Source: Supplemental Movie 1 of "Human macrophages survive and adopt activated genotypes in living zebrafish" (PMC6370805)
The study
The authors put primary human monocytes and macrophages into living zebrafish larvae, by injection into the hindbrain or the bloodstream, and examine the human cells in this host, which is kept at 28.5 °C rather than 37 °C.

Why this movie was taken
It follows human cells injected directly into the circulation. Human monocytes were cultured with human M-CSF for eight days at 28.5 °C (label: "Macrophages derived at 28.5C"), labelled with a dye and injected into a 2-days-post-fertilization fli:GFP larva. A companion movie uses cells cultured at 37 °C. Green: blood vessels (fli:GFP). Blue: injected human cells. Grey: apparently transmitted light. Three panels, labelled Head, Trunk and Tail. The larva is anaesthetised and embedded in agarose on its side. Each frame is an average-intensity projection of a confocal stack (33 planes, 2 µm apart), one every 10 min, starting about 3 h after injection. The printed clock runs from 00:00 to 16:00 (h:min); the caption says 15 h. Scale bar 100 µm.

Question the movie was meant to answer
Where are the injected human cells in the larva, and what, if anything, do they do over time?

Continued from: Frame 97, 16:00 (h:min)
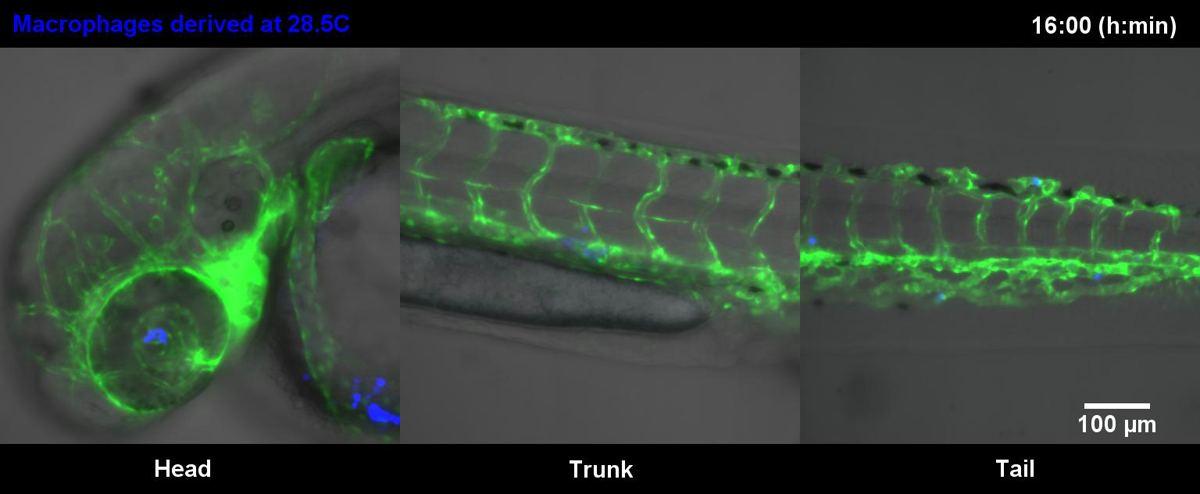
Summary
The larva's circulation probably distributes the injected human cells, and adhesion or trapping in narrow or slow-flow vessels decides how long each one stays. At 00:00, about three hours after injection, cells already lie near the ear, over the yolk, along the ventral trunk vessels and in the caudal plexus, mostly rounded. Many are detained only briefly. By 06:00 the head and most of the yolk have lost visible cells, yet new ones keep lodging until the end. Some stay for hours: a hindbrain cell from 08:10 to 11:20, a dorsal tail vessel cell from about 11:00 to 16:00. In the tail, slow travel is stop-and-go and, in every sustained case I can follow against the vessels in the axial band or plexus, trunkward: a clump covers about 140 µm by 02:00 and then stalls, a cell about 60 µm from 04:20 to 05:40, and an attached pair creeps at about 1 µm/min from 13:20 to 14:30. The trunk cluster keeps its anchorage for 16 hours but loses about four-fifths of its label. Cells gather over the yolk from 11:40, and signal curls over the lens at 13:20 and 16:00.

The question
The human cells, or at least their label, are in or over the caudal plexus, axial trunk vessels, intersegmental and dorsal vessels, yolk, hindbrain and eye. They circulate, lodge, detach, re-lodge, and occasionally change shape or creep. The movie answers "where" fairly clearly (00:00, 11:40, 16:00) and "what do they do" only partly. Slow displacement at the eye margin (05:30–05:50), in the hindbrain (09:10–09:20) and in the tail fits crawling, but the trunkward bias matches venous return, so passive, adhesion-limited movement fits too. The projection cannot establish extravasation, ten-minute intervals make cell identities uncertain, and dye alone does not prove viability. In the companion larva with cells cultured at 37 °C, many more cells fill the tail at the start and the trunk label also falls steeply, so the loss is not peculiar to 28.5 °C cells; one larva each, unequally loaded, cannot show a temperature effect.

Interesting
1. The trunk cluster loosens and dims steadily from the first hours without leaving its site. Bleaching alone is unlikely, since the dorsal tail vessel cell loses only about a tenth of its signal in its last four hours. Cells may be leaving, dying or being taken up by host macrophages or endothelium. Two specks below cell size persist for hours, over the arches (from 04:40) and in the plexus (from 05:30), and the first then moves about 70 µm, as debris inside a phagocyte might. I am confident of the loss, unsure of the cause; a human-specific marker, a death reporter and labelled host macrophages would test it.

2. Slow caudal travel in the axial band and plexus is trunkward (00:00–02:00, 04:20–05:40, 13:20–14:30), with stops of up to two hours. This may be rolling downstream or flow-guided crawling. The direction is secure, the mechanism is not. Image every few seconds with labelled erythrocytes, then stop the heartbeat or block integrins.

3. The host keeps building vessels: longitudinal fli:GFP strands lie along the trunk midline at 06:00 and 11:40, more extensive than at 00:00, and a narrow channel becomes distinct over the yolk by 14:00. The strands resemble parachordal cells, lymphatic precursors that lie in the horizontal myoseptum at this age (PMC6397306), so development probably continues despite the graft. I am moderately sure; a lymphatic reporter and uninjected siblings would test identity and timing.

